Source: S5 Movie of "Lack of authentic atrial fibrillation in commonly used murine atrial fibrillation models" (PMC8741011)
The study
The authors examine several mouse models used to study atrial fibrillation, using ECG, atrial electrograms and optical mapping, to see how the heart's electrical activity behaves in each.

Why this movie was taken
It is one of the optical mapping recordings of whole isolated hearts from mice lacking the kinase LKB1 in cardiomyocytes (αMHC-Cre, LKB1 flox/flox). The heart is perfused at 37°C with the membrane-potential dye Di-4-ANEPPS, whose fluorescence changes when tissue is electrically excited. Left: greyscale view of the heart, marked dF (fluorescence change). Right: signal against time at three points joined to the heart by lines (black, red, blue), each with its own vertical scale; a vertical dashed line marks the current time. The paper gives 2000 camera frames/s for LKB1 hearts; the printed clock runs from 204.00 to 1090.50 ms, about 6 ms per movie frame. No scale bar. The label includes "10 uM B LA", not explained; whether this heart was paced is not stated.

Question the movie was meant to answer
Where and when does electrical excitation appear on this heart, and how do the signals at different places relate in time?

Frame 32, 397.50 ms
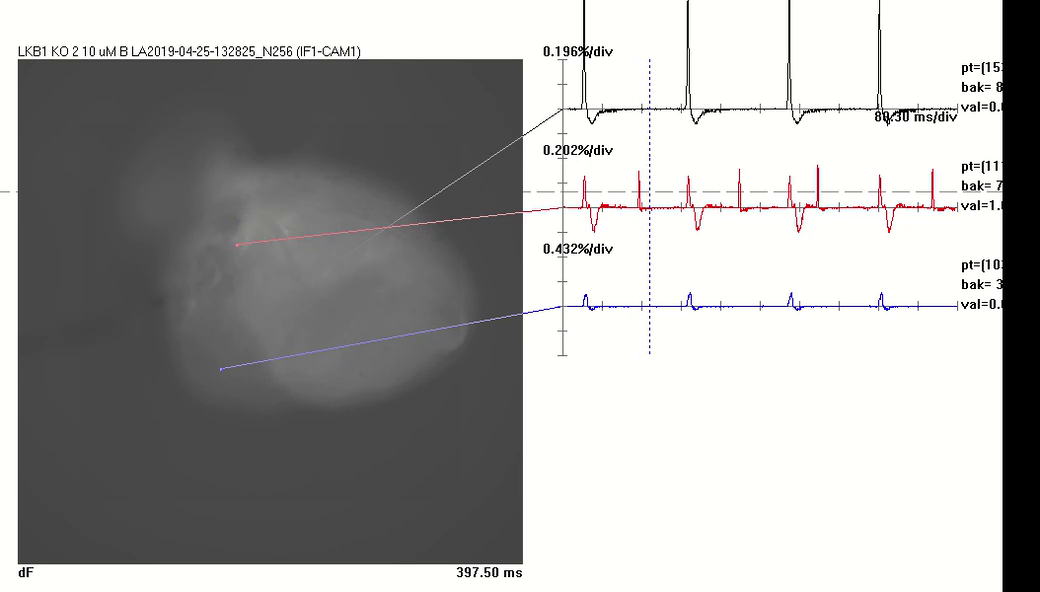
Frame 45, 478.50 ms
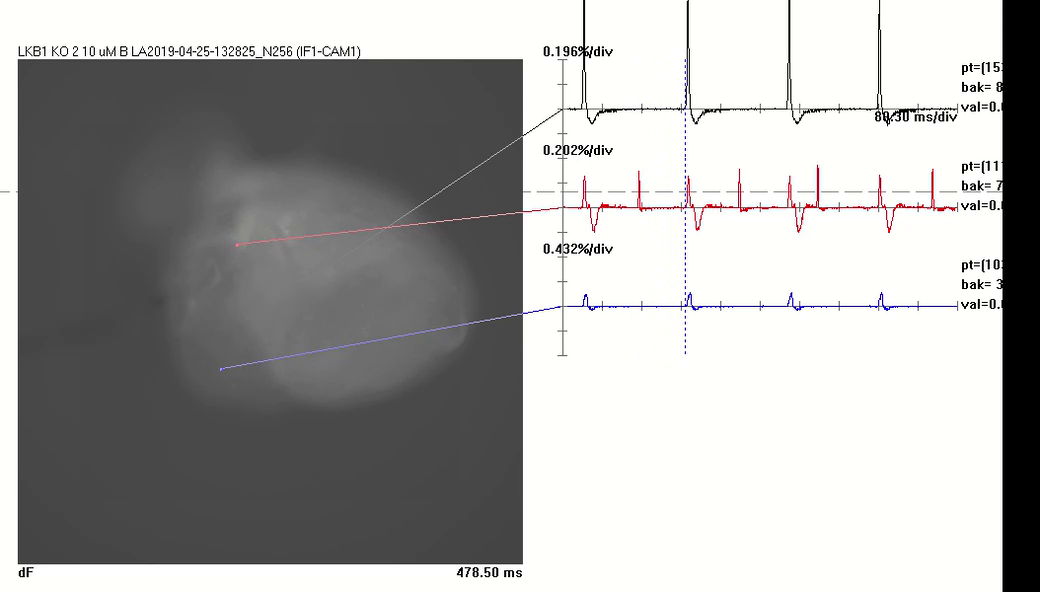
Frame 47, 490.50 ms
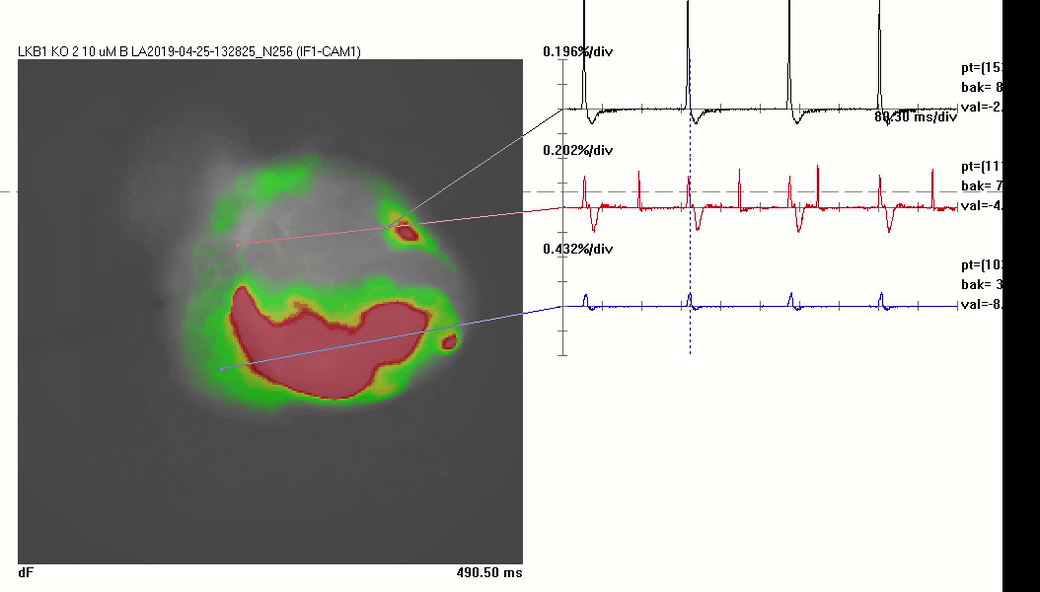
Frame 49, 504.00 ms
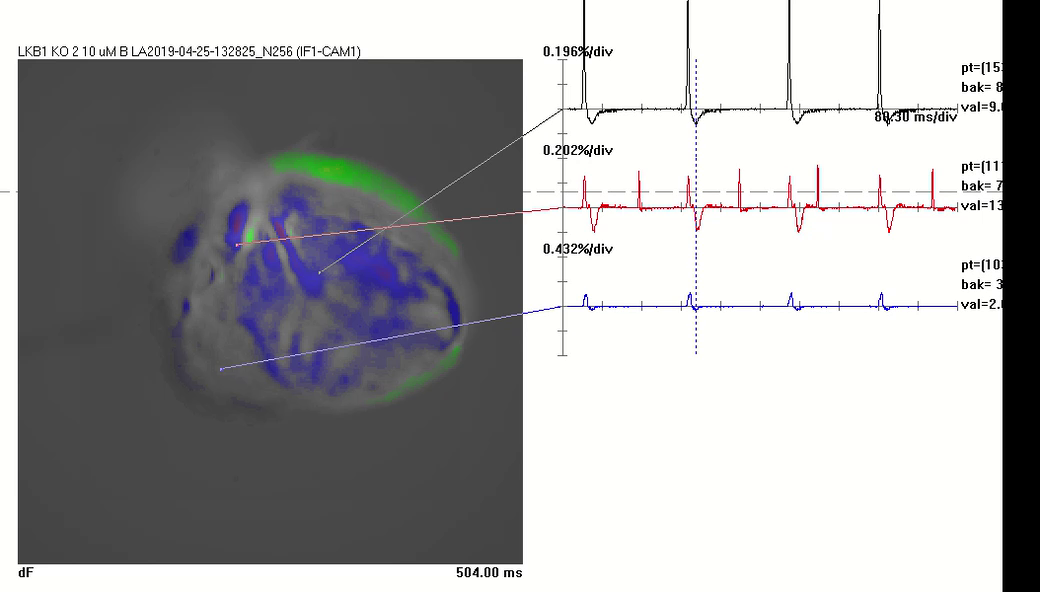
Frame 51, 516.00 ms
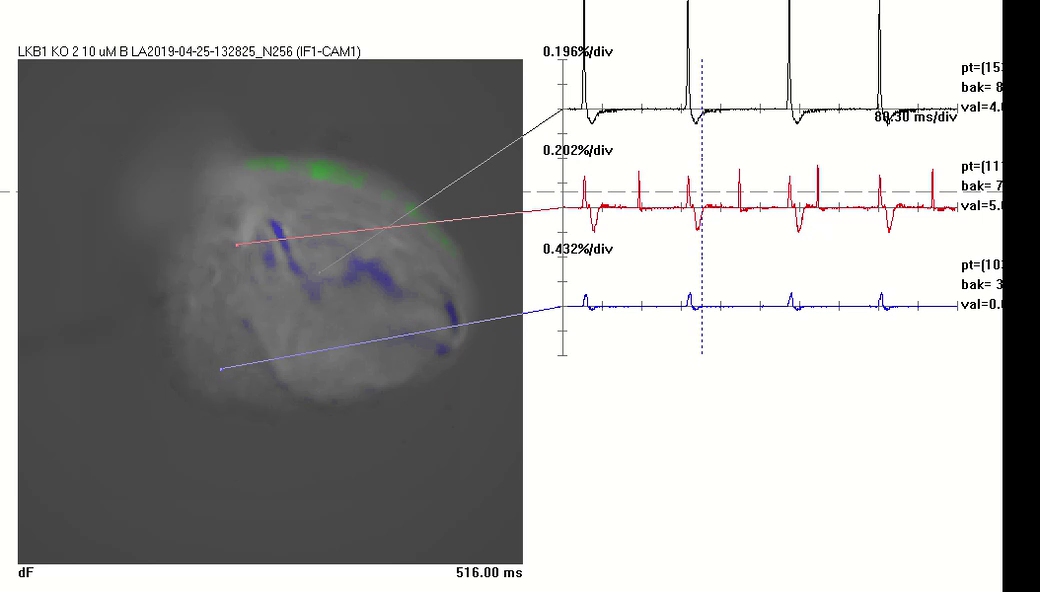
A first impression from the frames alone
A focus at the base fires four times from about the same spot and never recruits its surroundings. Frames show a compact response near 372, 597-603, 778.5 and 1035-1041 ms, covering at most about 4% of the visible heart and gone within about 12 ms. The black and blue traces stay flat each time. Established knowledge: healthy atrial muscle is well coupled and relays such an impulse as a broad wave. Inference: a surviving island of excitable atrial, venous-sleeve or atrioventricular-ring tissue has exit block, from low sodium-channel availability, connexin loss or fibrosis. Fibrillation is not needed to explain it.

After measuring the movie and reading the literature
Isolated pacemaker spot fires without exciting the atria
In this LKB1-deficient mouse heart a small patch at the base fired four times between ventricular beats without visibly spreading into the rest of the atria, a result the source paper already reports and attributes to the natural pacemaker area.

The observation is real, and the paper already reports it. In S5 a patch at the base of one LKB1-deficient heart lights four times between ventricular beats, and 4 of 4 events stay local. Each covers about 1 to 4% of the area painted by a ventricular beat. The detector paints nothing in 82 quiet frames, and the black and blue traces are flat each time.

What cannot be tested here comes first. The movie does not mark the node, and no local pacing or staining was done on the mapped patch, so tissue and cause are inferred. One of the four events, frame 93, falls in late relaxation, and the grey change around it is in the contraction range; only the other three have whole-heart movement at quiet levels. My earlier motion figure included painted pixels and is withdrawn. The 'same spot' is approximate: in 2 of 4 events the patch moves along a short strip, and the other two occupy a single frame. Three of the four delays after the ventricular beat are nearly equal, so S5 alone is thin proof of independence.

S4 helps: three focal spikes fall between two ventricular beats, which excludes one-to-one coupling there. Its label suggests the same heart minutes earlier, so it is a repeat, not a second animal. In dissected knockout atria, S7, 3 of 3 discharges peak at 633-723 painted pixels, against 21,488 in the control, S6. In S8, appendage pacing lights up to 3710 connected pixels but no painted region reaches the node. That speaks for failed propagation and against complete inexcitability. The control heart, S3, shows a broad atrial response before the ventricle.

The best explanation is a surviving sinoatrial-node area with exit block, at about 0.85. The node identity comes from the paper's dissected atria. Figure 6 shows almost no Scn5a and little Cx40 message, with more collagen message, and Figure 4 shows fibrosis. These fit the block but do not separate its causes.

The source says independent focal sites occurred in 6 of 7 hearts, cites S5, says they did not propagate to the whole atrium, and concludes atrial standstill or myopathy. S1 to S3 Figs add nothing on the focus. The nearest independent paper opened, on atrial AMPK loss, reports the same channel losses with slowed conduction. The first reader rediscovered the paper's own result. Nothing substantive remains as new.

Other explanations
1) Another surviving island (venous sleeve, AV ring), 0.08. For: S5 cannot identify tissue. Against: isolated KO atria place activity at the SAN area (Fig 5D, S7), though in a different preparation. 
2) Wider wave hidden by display threshold, 6 ms sampling or the far side, 0.03. For: one face, thresholded paint. Against: black and blue traces flat 4 of 4; KO atria opened flat show no spread. 
3) Ventricle-coupled echo, 0.02. For: 3 of 4 delays are 117-124 ms. Against: the fourth is 64 ms; S4 shows 3 focal spikes between two ventricular beats, about 20, 107 and 289 ms after the first (from trace pixels and clock); atria without ventricles still fire. 
4) Motion or display artefact, 0.02. For: frame 93 lies in late relaxation with ring change 3.14, in the contraction range. Against: 0 px in 82 quiet frames, narrow spikes, 3 of 4 events with whole-heart grey change at quiet level.

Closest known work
PMC8741011 (opened): the source; same movie, finding and proposed causes. It names the SAN area where the reader named a generic island. Nothing substantive is left as new. 
PMC9089788 (opened): nearest independent paper; atrial AMPK deletion lowers Scn5a/Nav1.5 and Gja5 and delays left atrial activation, and it cites Kim 2015 (not opened) for reduced Scn5a after cardiac LKB1 deletion. Differs: slowed conduction and AF, no isolated focus in the passages read. 
PMC4182046 (opened): Erbb2 mutant embryos show atrial conduction block on Di-4-ANEPPS mapping; different gene and stage, and connexin loss thought unlikely. 
PMC6305593 (abstract only): SCN5A-E161K carriers with occasional exit block. 
PMC4325882 (abstract only): SAN fibrosis and discrete exit pathways.

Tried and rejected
Paint noise (0 px in 82 quiet frames). Motion as the source: rejected for 3 of 4 events, not cleanly for frame 93; the earlier motion figure in a check is withdrawn because it included paint. 1:1 ventricular coupling. A perfectly fixed point (2 of 4 events move). Undersized heart mask (replaced). Complete atrial inexcitability (S8 appendage responses up to 3710 px; could include passive spread from the electrode). Pacing of this heart is not stated; the Methods rate of 7-8 Hz, 125-143 ms, does not match the 176-262 ms focal intervals.

